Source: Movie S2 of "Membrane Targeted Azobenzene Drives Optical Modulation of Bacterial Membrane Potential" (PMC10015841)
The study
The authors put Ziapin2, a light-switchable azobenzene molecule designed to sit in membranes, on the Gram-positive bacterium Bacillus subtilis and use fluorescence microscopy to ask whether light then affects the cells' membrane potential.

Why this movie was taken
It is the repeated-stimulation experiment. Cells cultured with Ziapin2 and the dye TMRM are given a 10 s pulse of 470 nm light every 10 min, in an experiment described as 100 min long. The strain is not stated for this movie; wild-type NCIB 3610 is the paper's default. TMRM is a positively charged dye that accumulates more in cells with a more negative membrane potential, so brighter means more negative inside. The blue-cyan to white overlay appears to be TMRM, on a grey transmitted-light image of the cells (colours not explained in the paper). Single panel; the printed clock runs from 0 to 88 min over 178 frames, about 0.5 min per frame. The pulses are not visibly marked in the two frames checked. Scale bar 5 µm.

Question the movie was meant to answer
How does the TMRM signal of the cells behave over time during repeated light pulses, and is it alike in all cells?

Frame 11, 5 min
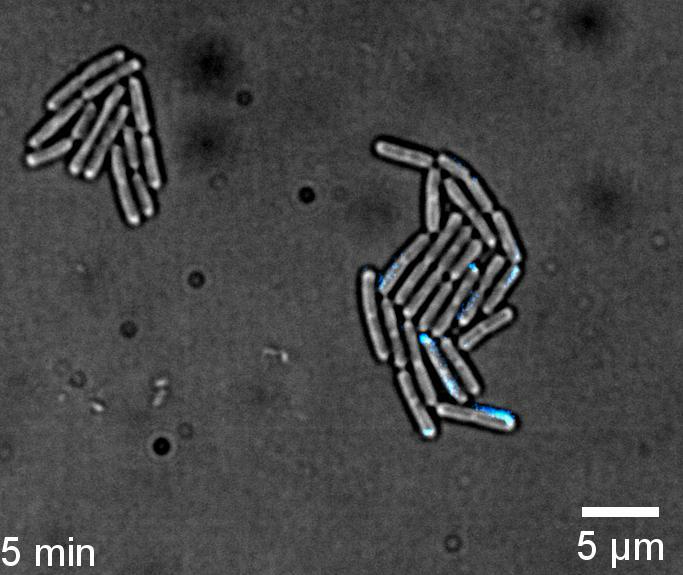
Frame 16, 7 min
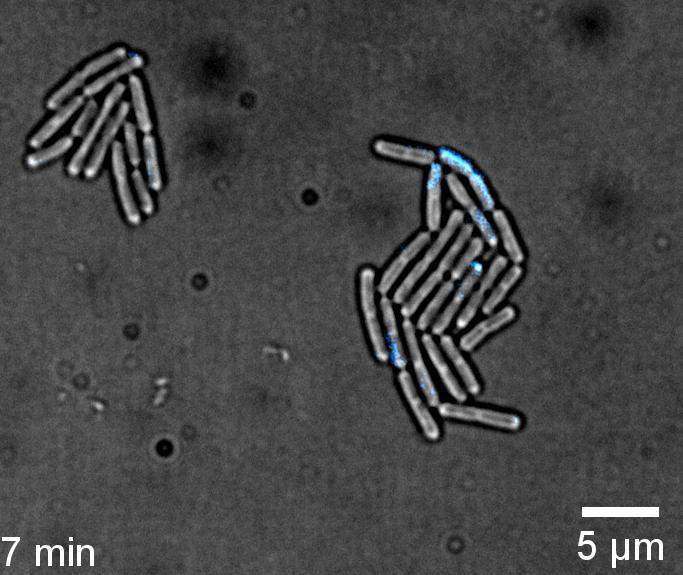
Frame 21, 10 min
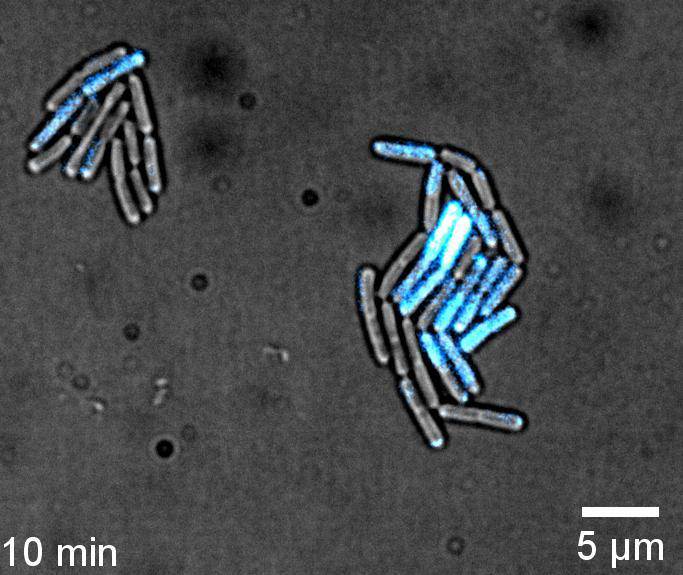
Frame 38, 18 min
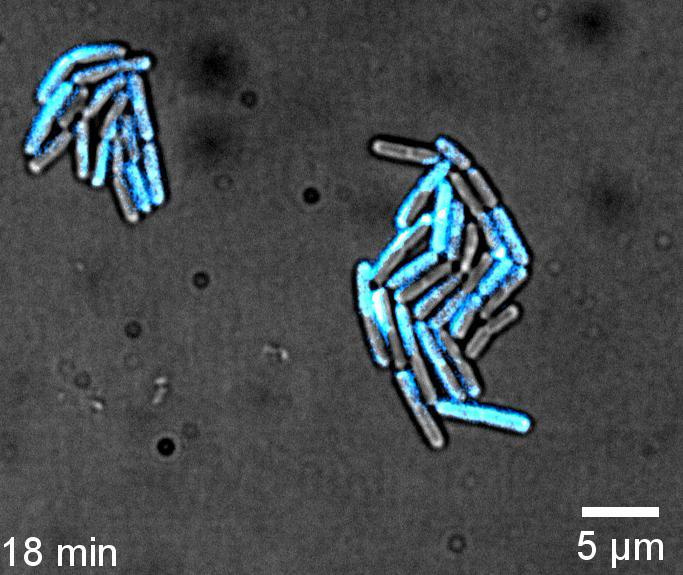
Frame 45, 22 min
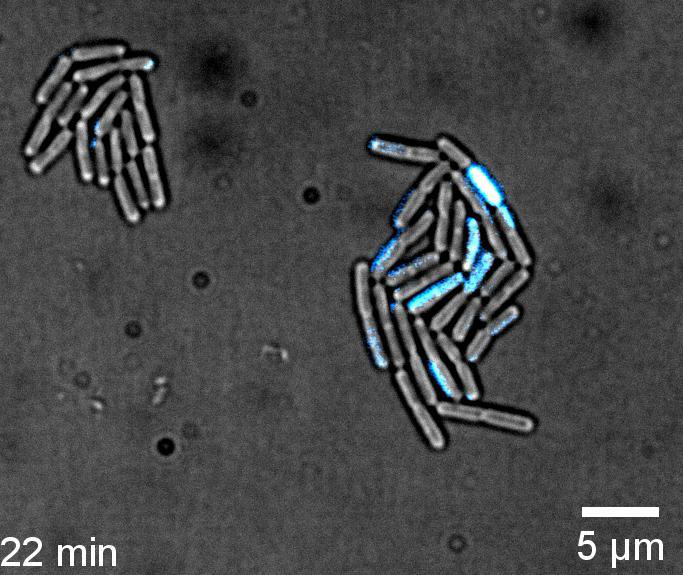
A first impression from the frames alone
Single cells hyperpolarize alone between the 10 min surges. Between surges, single rods fill with TMRM and empty again within under a minute to a few minutes while touching neighbours stay dark (frames 26, 45, 51, 71, 74, 112, 172). Some fire twice within about two minutes. A field-wide light pulse cannot select one cell, so each membrane probably has its own excitable ion flux, which the pulse may only synchronize. Stress from dye, Ziapin2 or imaging light could also cause the flashes.

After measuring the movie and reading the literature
A few still bacteria flash alone between pulses
Between light pulses much of the single-cell glow follows cells that are moving, in a movie that probably shows change rather than brightness, but 8 flashes in 7 nearly motionless cells or half-cells are real, isolated rises in dye signal whose cause this movie cannot tell.

What this movie cannot provide comes first: there is no raw TMRM, no unstimulated or Ziapin2-free movie and no second voltage reporter. Cause and true duration of the flashes are therefore untested.

Bacillus subtilis carrying Ziapin2 brightens together in TMRM after each 10 min pulse. The first reader saw single rods light alone in between. The light is real in the file: 0.2-3% of the field in gaps, 10-18% at surges, with no duplicated frames and little drift.

Much of it follows movement. Pixels a cell had just entered were lit at 0.161, pixels it had left at 0.056, in 82 of 82 gap frames with the same sign, while surges were nearly equal. A stricter control held in 4 of 4 frames, but only four qualified. Several listed examples, frames 26, 47-53 and 74, include sliding or leaning cells with bright crescents. This fits an overlay of recent change, as do the dF axis of Fig. 5a, the much slower decay in Fig. 4c and the black reference frames in Movie S1 and Fig. S5. The subtraction is inferred: the Methods do not state it, frame 1 is bright, a noise test was inconclusive, the arrival curve is nearly symmetric in time and the link to displacement is weak (rank correlation 0.20).

Movement does not explain everything. A strict filter kept 16 events; 15 of 16 turn on and off with dark surroundings. Eight of these, at seven sites, moved one pixel or less. All eight fill a cell or half-cell rather than an edge, with outlines unchanged before and after. One half-rod lights at frame 115, is dark at 116 and lights again at 117; its sister half follows at 118. Eight of the 16 last one frame, which speaks against my earlier idea of a lasting step seen through a fixed window.

So what is seen is a small set of genuine, cell-bounded rises in displayed TMRM: eight flashes, a lower bound from one movie. What is untested is whether they are spikes, small fluctuations exaggerated by clipping and saturation, or stress, and whether the pulse only synchronizes them. Fig. S5b, with Ziapin2 and no light, is nearly dark, though sparse stills could miss brief events.

The paper reports only shared surges; its Fig. 5b stills contain gap light without comment. The nearest paper I opened describes variable, unsynchronized single-cell spikes in E. coli. What is left as new is the case in B. subtilis between pulses. Raw TMRM from unstimulated cells, tracked one by one, would decide.

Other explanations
For the 8 still-cell flashes: 
1. Brief single-cell hyperpolarization, autonomous or triggered late by the pulse. For: 8 of 8 stop at cell or septum boundaries; 1 half-rod fires twice; sister halves light in succession. Against or untested: no second reporter, no channel mutant, no unstimulated movie; Fig. S5b (TMRM+Ziapin2, no light) is nearly dark, though stills at long intervals could miss brief flashes; Fig. 4c is flat for about 2 min before light. About 35%. 
2. Small fluctuations in potential or dye uptake in growing or dividing cells made all-or-none by clipping and saturation (51% of lit pixels in or next to saturation). Flash brightness overlaps that in surges, but that scale is clipped, so it does not exclude this. About 45%. 
3. Tilt or focus change. Weakened: outlines unchanged in 8 of 8 before and after by eye; the flash frame itself is covered by the overlay. About 12%. 
4. Display or registration error not detected. About 8%. 
Stress from dye, Ziapin2 or imaging light could drive 1 or 2; untested. Autonomous excitability that the pulse only synchronizes: untested, about 15%.

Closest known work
Nearest: PMC11928028 (passages opened): E. coli under blue light, ThT and TMRM; single cells spike with more variability and less synchrony than clusters, and it cites second-long uncoordinated voltage spikes in single E. coli (Kralj 2011, Bruni and Kralj 2020, not opened). Same: unsynchronized single-cell transients. Left as new: 8 flashes at 7 sites in B. subtilis with Ziapin2 between 470 nm pulses, bounded by septa. 
PMC10015841 (source, opened): same movie, shared surges only. 
PMC6511025 (passages): B. subtilis, stimulus-evoked hyperpolarization; notes cell-to-cell heterogeneity. 
PMC13692229 (passages): B. subtilis hyperpolarizes on oxygen drop, over about an hour. 
PMC12021945 (passages): Ziapin2 and antibiotics in B. subtilis; no such flashes in the passages read.

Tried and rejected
Splicing, flicker and drift: rejected. Noise-lag proof of frame differencing: not obtained. A fixed three-frame window: not supported, since flash length varies from one to four frames. Reading the arrival curve as the memory of a baseline: withdrawn, as it is nearly symmetric. Per-cell segmentation and flash rate: not achieved. Counting all 275 full-width component events: not used, because the majority lie on pixels not stably occupied. My earlier verdict that the flashes are mainly artefact: narrowed after checks.

